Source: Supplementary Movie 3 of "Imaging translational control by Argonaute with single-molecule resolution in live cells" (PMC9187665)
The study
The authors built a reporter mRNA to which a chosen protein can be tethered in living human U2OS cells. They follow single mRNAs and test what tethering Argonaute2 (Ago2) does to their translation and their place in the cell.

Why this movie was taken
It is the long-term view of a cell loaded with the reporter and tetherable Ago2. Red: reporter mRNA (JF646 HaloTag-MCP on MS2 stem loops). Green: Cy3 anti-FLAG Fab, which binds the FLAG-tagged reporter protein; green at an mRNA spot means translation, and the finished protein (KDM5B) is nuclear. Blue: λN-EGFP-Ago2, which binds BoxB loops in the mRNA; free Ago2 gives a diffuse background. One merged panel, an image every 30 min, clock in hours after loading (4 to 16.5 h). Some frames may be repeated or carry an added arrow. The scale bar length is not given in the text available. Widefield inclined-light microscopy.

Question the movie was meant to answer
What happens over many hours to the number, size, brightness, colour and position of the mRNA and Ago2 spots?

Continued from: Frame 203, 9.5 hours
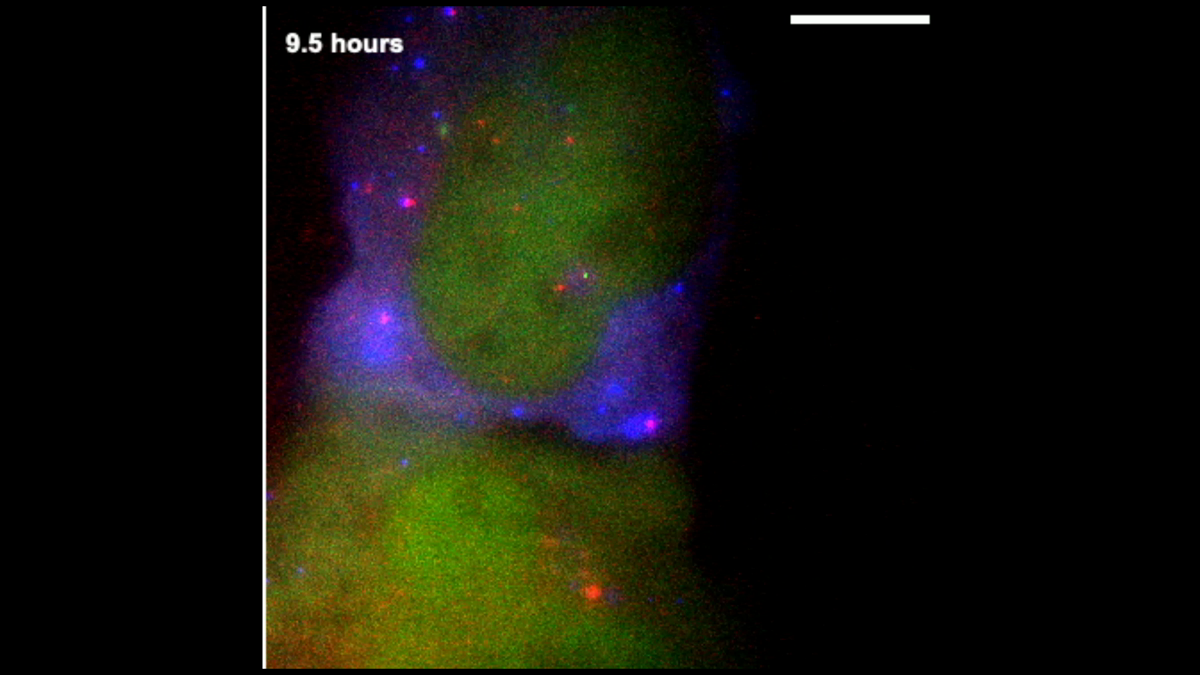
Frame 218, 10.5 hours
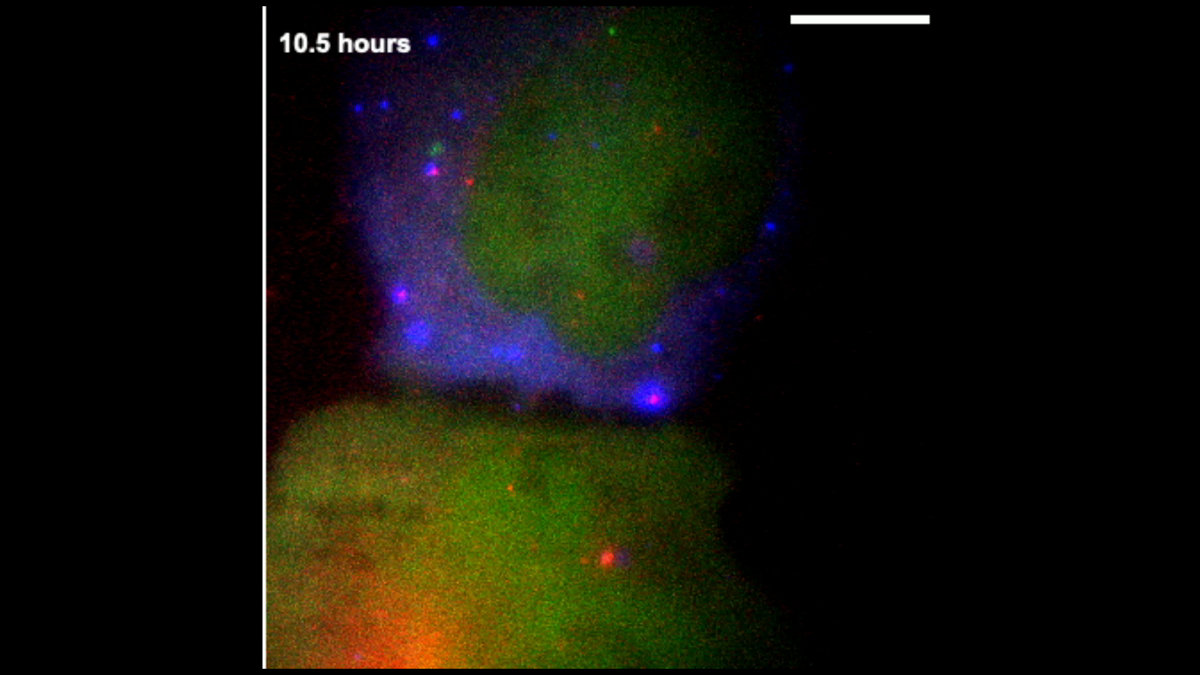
The cell has completed the merger suggested at 9.5 h: the elongated Ago2 assembly rounded up by 10 h and is now one large, bright body with mRNA well inside its outline. Rounding after contact, with the size of the two partners kept, supports true fusion over chance overlap, and resembles the liquid-like coalescence known for P-bodies, although no P-body marker is present. The mRNA stays a compact spot about 1.4 to 1.7 times as bright as the complex before contact, so it has probably gained mRNA and joining has not visibly destroyed it.

As the bunched cytoplasm spreads, its broad Ago2 patch resolves into an Ago2-mRNA complex and a separate, compact Ago2 body without mRNA, so I was wrong to favour concentrated diffuse Ago2 there.

The inner complex also persists, but its mRNA is back to its 9 h brightness, so its rise at 9.5 h was brief. Total mRNA falls to about six spots, with only two clearly over the nucleus, so scattered molecules are going while Ago2-bound ones endure; decay, clustering, lower transcription or focus could contribute. One mRNA at the nuclear edge lacks obvious Ago2, and no cytoplasmic mRNA carries convincing Fab. Fab beside the inner complex lies well apart from its mRNA, so it does not establish translation.

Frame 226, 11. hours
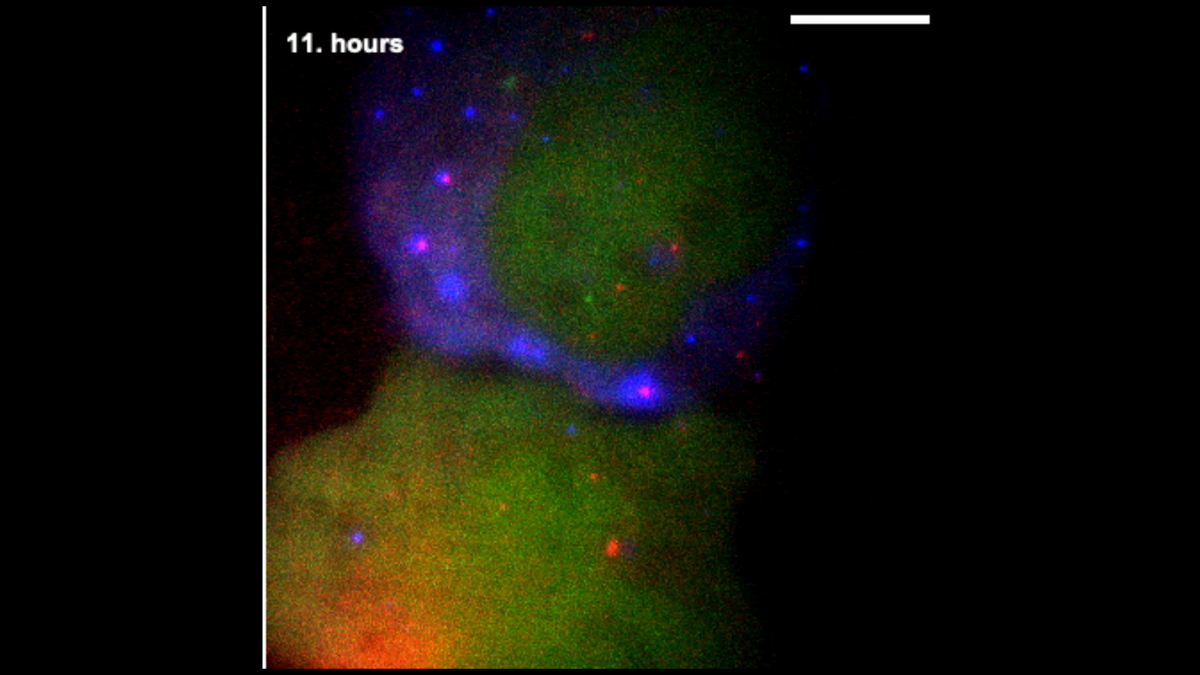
The cell holds its silenced mRNA in the same three Ago2 complexes, which have survived another half hour of movement and reshaping. The fused body keeps one compact mRNA spot inside a broad Ago2 envelope, which supports lasting fusion rather than a passing overlap, with no sign that the mRNA is being dispersed or destroyed. The mRNA-free Ago2 body has also kept its identity beside a complex.

Between them, two faint Ago2 foci have become one brighter, elongated patch without mRNA. They may be coalescing, but the neighbour is now pressing against this narrowed margin, so crowding or thicker cytoplasm could contribute.

The Fab patch once beside the inner complex probably now lies well away from it, which argues against translation on that mRNA. The mRNA at the nuclear edge is gone from its earlier position, and its fate is unknown. Total mRNA is about eight spots, three or so over the nucleus, so the fall to six was partly fluctuation.

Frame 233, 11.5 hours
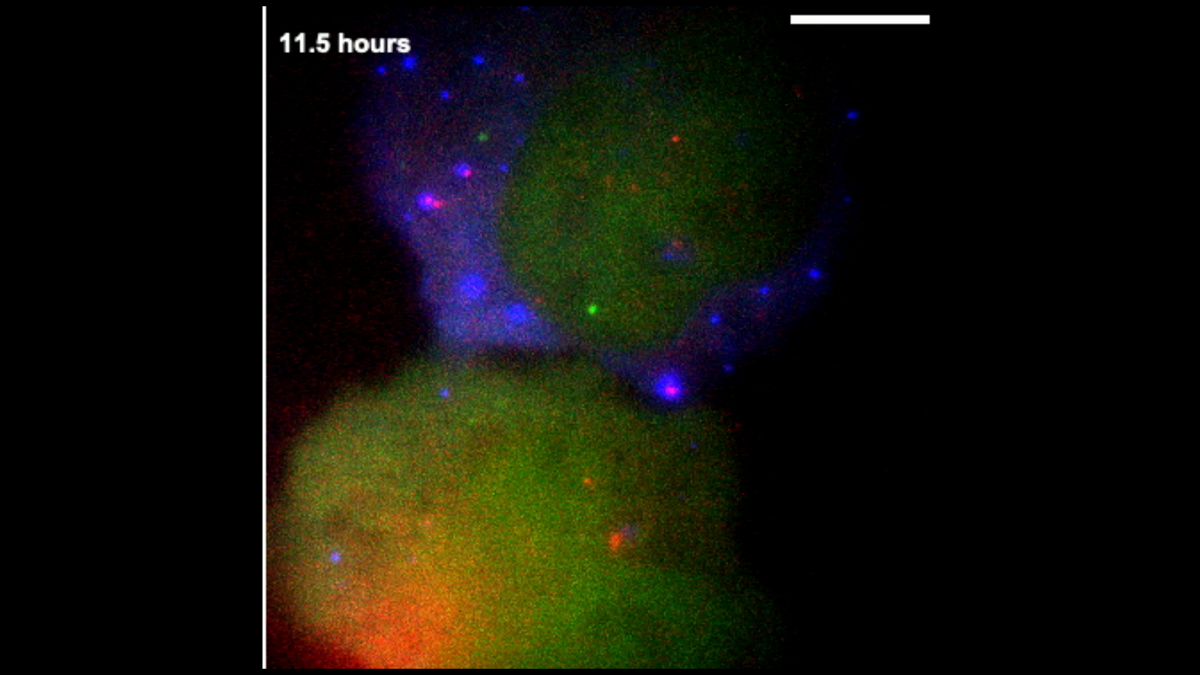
The Ago2 assembly forming between the complexes has now probably coalesced: the elongated patch seen at 11 h is one compact, round body without mRNA. Because it keeps a sharp outline as the cytoplasm around it is squeezed and reshaped, crowding alone is now a weaker explanation. It has drawn closer to the older mRNA-free Ago2 body, yet the two stay separate.

All three Ago2-mRNA complexes persist. The lower of the two beside the nucleus now shows two adjoining mRNA spots, one within its Ago2 and one at its edge. Together they are about a quarter brighter than the single spot at 11 h, so arrival of a second silenced mRNA is likelier than splitting of the original cluster, though molecules could also have moved during exposure. The fused body still holds compact mRNA.

A Fab point over the lower nucleus, faint at 11 h, is much brighter but has no mRNA, so it fits aggregated protein or Fab better than translation. Only a few mRNAs, mostly faint, lie over the nucleus, and the total is little changed.

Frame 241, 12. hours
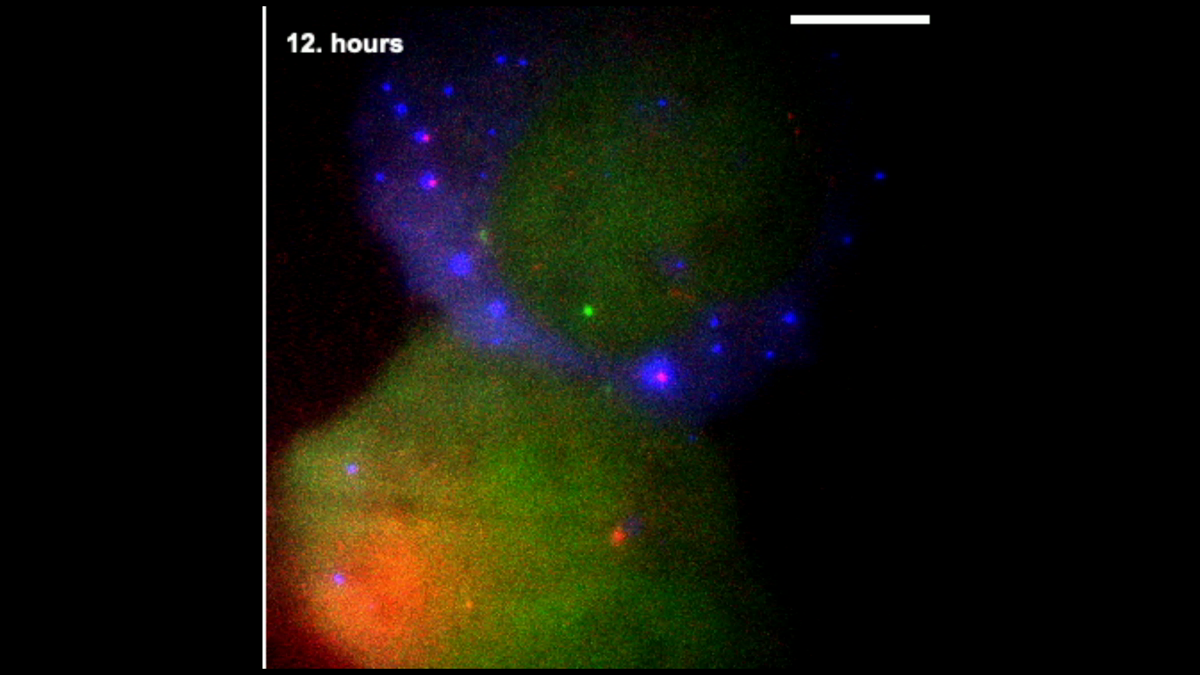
The cell's reporter mRNA is now concentrated almost entirely in three Ago2 complexes. The lower of the two beside the nucleus, which had two adjoining mRNA spots at 11.5 h, now has one compact spot. Its mRNA signal is only about half that of the pair, while the upper complex's is unchanged, so one mRNA probably moved off, decayed or left focus; lasting docking would have kept the combined signal. Its slight offset from Ago2 matches that in the other complexes, so it probably reflects channel misalignment.

The fused body looks broader in Ago2 around its single mRNA spot, as expected if it is recruiting more Ago2 or absorbing small foci, though focus could contribute. The two mRNA-free Ago2 bodies remain round and separate while the margin reshapes and the neighbour spreads against it, so proximity alone has not made them fuse.

The distinct mRNA over the nucleus is gone, leaving a few faint spots, consistent with few new transcripts. The mRNA-free Fab point has held its place over the lower nucleus, further evidence against translation there.

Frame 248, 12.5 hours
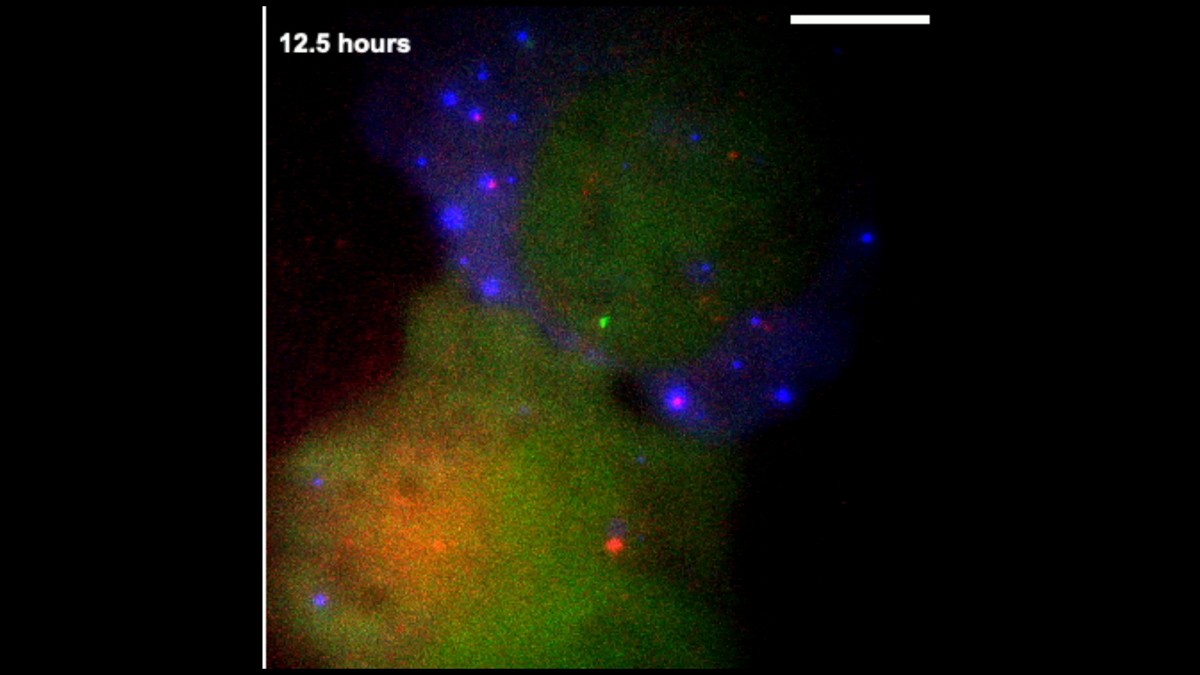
The cell is probably consolidating its Ago2 into fewer, larger bodies while the three silenced Ago2-mRNA complexes persist. Several close pairs of small foci, in the outer cytoplasm and on the far side of the fused body, each appear to have given way to one brighter focus. This fits coalescence, although no contact was caught and focus could contribute.

The fused body keeps one compact mRNA spot, but its Ago2 envelope is tighter again, so the broadening I linked to recruitment at 12 h was probably mostly focus or cell thickness. The two mRNA-free bodies have moved apart as the cytoplasm between nucleus and neighbour narrows to a thin strip, showing that they were not committed to fusing.

Near the lower nucleus, faint mRNA lies beside an Ago2 focus, possibly a newly bound molecule. One clearer mRNA over the nucleus suggests supply has not entirely stopped. No cytoplasmic mRNA carries convincing Fab, and the Fab point over the lower nucleus, now slightly elongated, still lacks mRNA.

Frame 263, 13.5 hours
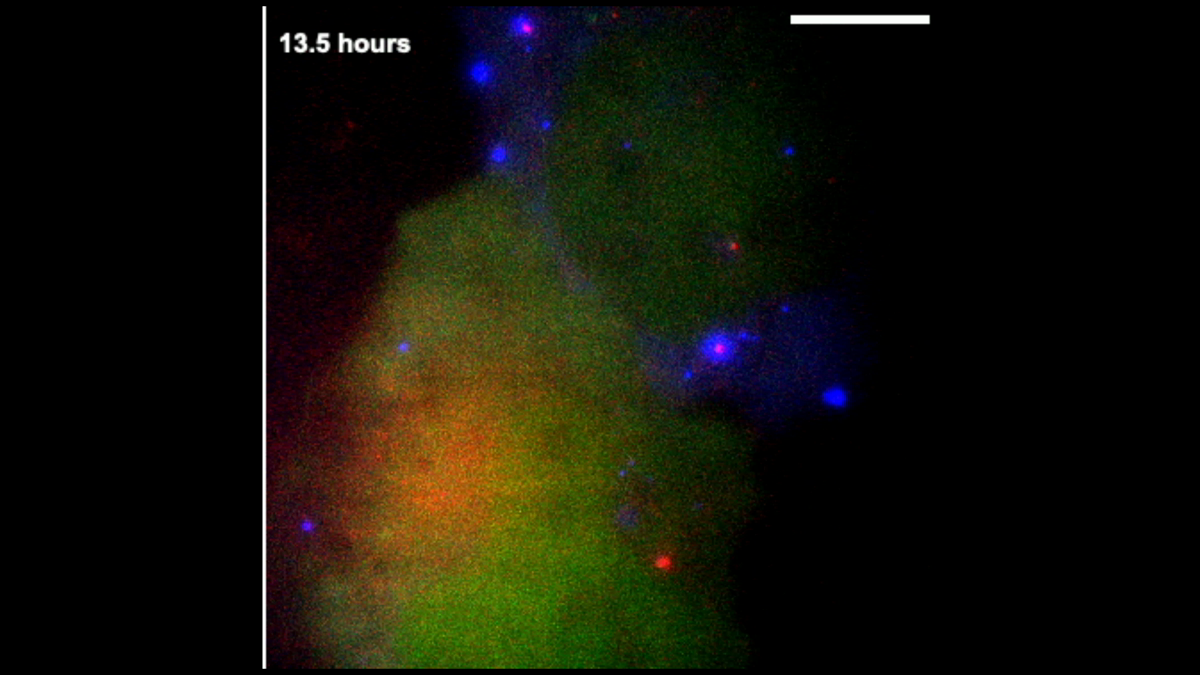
The cell keeps its silenced mRNA in Ago2 complexes while further coalescence probably goes on around them. At 13 h the lower complex beside the nucleus touched an mRNA-free Ago2 body, yet by 13.5 h they have separated with the mRNA still on its own Ago2, so contact does not always lead to fusion. The upper complex is no longer seen, but the whole cell has moved and probably carried it out of view; this is not evidence of decay.

The fused body is brighter and broader around its compact mRNA, with small Ago2 foci against or near it, consistent with absorption, though earlier broadening proved temporary. The outer Ago2 focus is larger and elongated, and a nearby focus is gone, so these two may have joined; its Ago2 is about what the two held together.

Few mRNAs lie over the nucleus, and no mRNA in the clear cytoplasm shows convincing Fab. At 13 h one mRNA over the nucleus carried weak Fab, which was fainter on a similar spot at 13.5 h, so occasional translation above or below the nucleus is possible. The mRNA-free Fab point has vanished by dispersal, degradation or loss of focus. Meanwhile the neighbour advances against the narrowed cytoplasm.

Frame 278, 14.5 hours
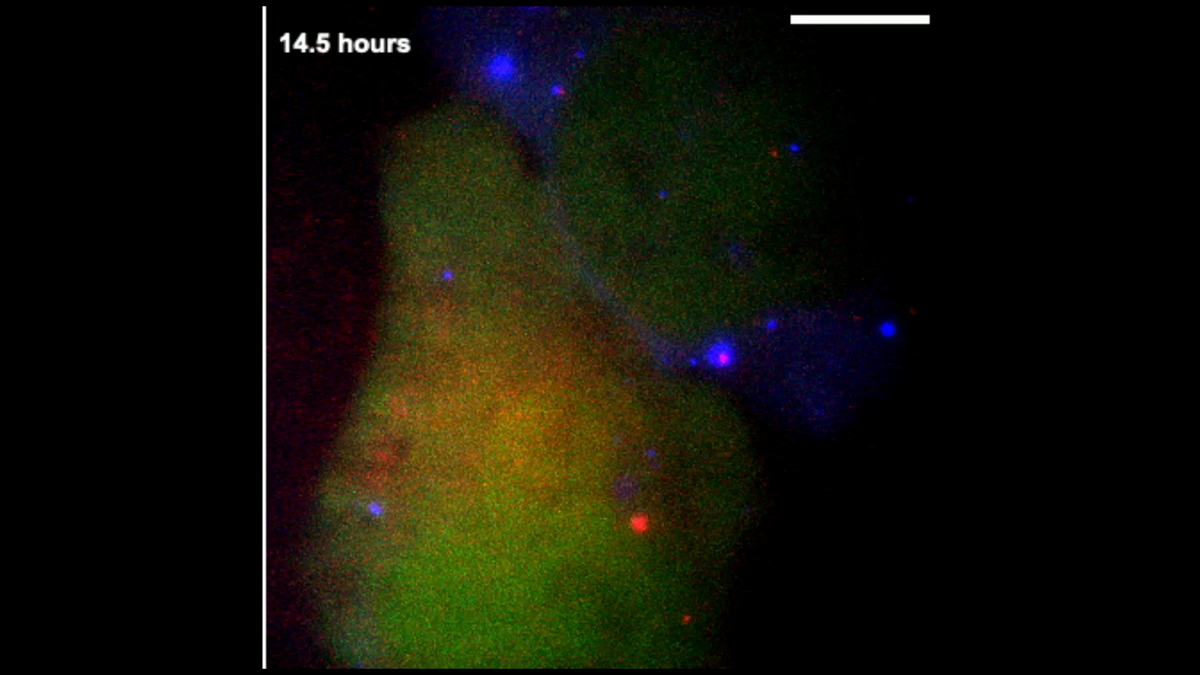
The cell now shows one mRNA-free Ago2 body beside its nucleus where there had been two: by 14 h a single broad round body lies in the region the pair occupied, and it persists at 14.5 h without distinct mRNA. The advancing neighbour, which pins the cytoplasm into a thin strip, may have squeezed the two together. However, contact was not caught, and the body holds clearly less Ago2 signal than the pair did combined, so one of the two may instead have been carried out of view. The lower Ago2-mRNA complex has probably also gone out of view upward, although fusion into this body with loss of mRNA cannot be excluded.

A small mRNA and Ago2 focus that lay apart beside the nucleus at 14 h now touch, consistent with docking. The outer elongated focus has rounded up, as a joined body should, but it is also smaller and dimmer than at 13.5 h, so coalescence there remains uncertain. The fused body keeps compact mRNA but is slightly tighter, so its 13.5 h broadening again was not lasting growth. Over the nucleus little mRNA remains, and no cytoplasmic mRNA carries convincing Fab.

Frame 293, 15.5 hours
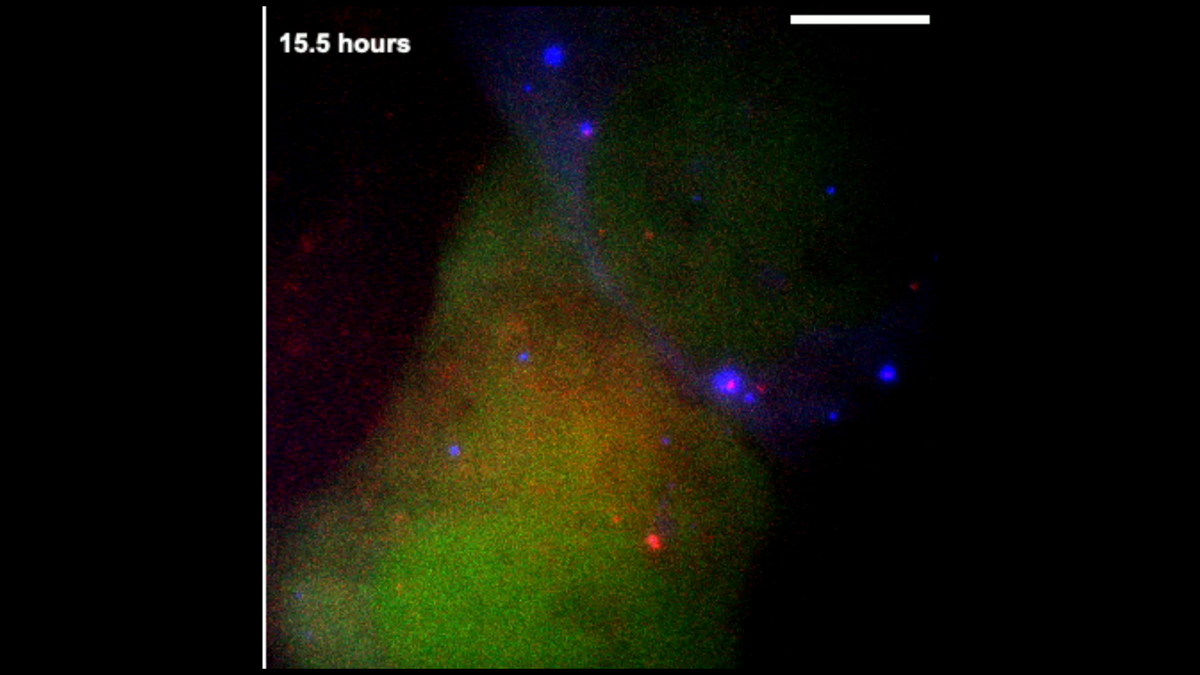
The small mRNA and Ago2 focus that met beside the upper nucleus at 14.5 h have become a lasting complex. They stay together at 15 and 15.5 h as the cell moves, with mRNA now inside a larger, brighter Ago2 spot. That supports docking followed by Ago2 recruitment, although focus could add brightness. At 15 h an Ago2 spot with apparent mRNA appears at the upper limit of view, which favours an older complex having been carried out of sight over its having lost its mRNA.

The mRNA-free body nearby is narrower again by 15.5 h, no larger than one of the earlier pair, so its breadth at 14-14.5 h was probably focus or cell thickness and fusion of the pair is less likely.

The fused body still holds compact mRNA. Of two small Ago2 foci near it at 15 h, one now presses against it and the other is no longer distinct, as expected if the body absorbs small foci; full fusion is not shown. A separate faint mRNA lies just beyond the touching focus and may be joining. Little mRNA remains over the nucleus, and none in the cytoplasm has convincing Fab. The neighbour's upper margin retracts, widening part of the squeezed strip.

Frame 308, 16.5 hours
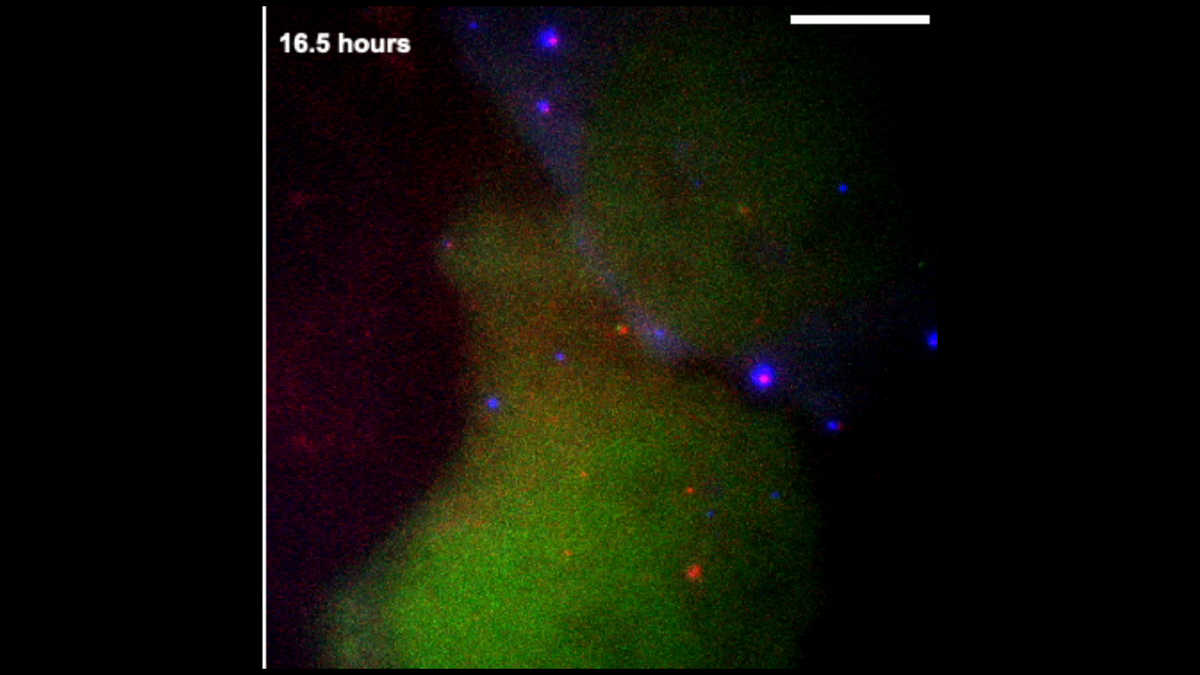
The cell brings its remaining complexes together beside the nucleus, but another fusion is not established. By 16 h an Ago2-mRNA complex returns from the upper limit of view and touches the large mRNA-free body; by 16.5 h one bright body with mRNA remains. This supports my view that the older complex had moved out of sight. However, the remaining body has no more Ago2 or mRNA than one partner alone, so the other has more likely left view again. The smaller complex that formed at 14.5-15.5 h survives beside it.

The fused body beside the neighbour has lost its touching Ago2 focus and is round, consistent with absorption. The faint mRNA beyond it did not join, as I had suggested: it apparently moved outward and now abuts a small Ago2 focus. The outer large focus neared that small one at 16 h, then separated, so contact still does not guarantee fusion.

A few large Ago2-mRNA complexes thus replace the scattered mRNAs of 4 h, without convincing Fab. An mRNA with adjoining Fab at the neighbour's border may be translating, but its cell is uncertain.

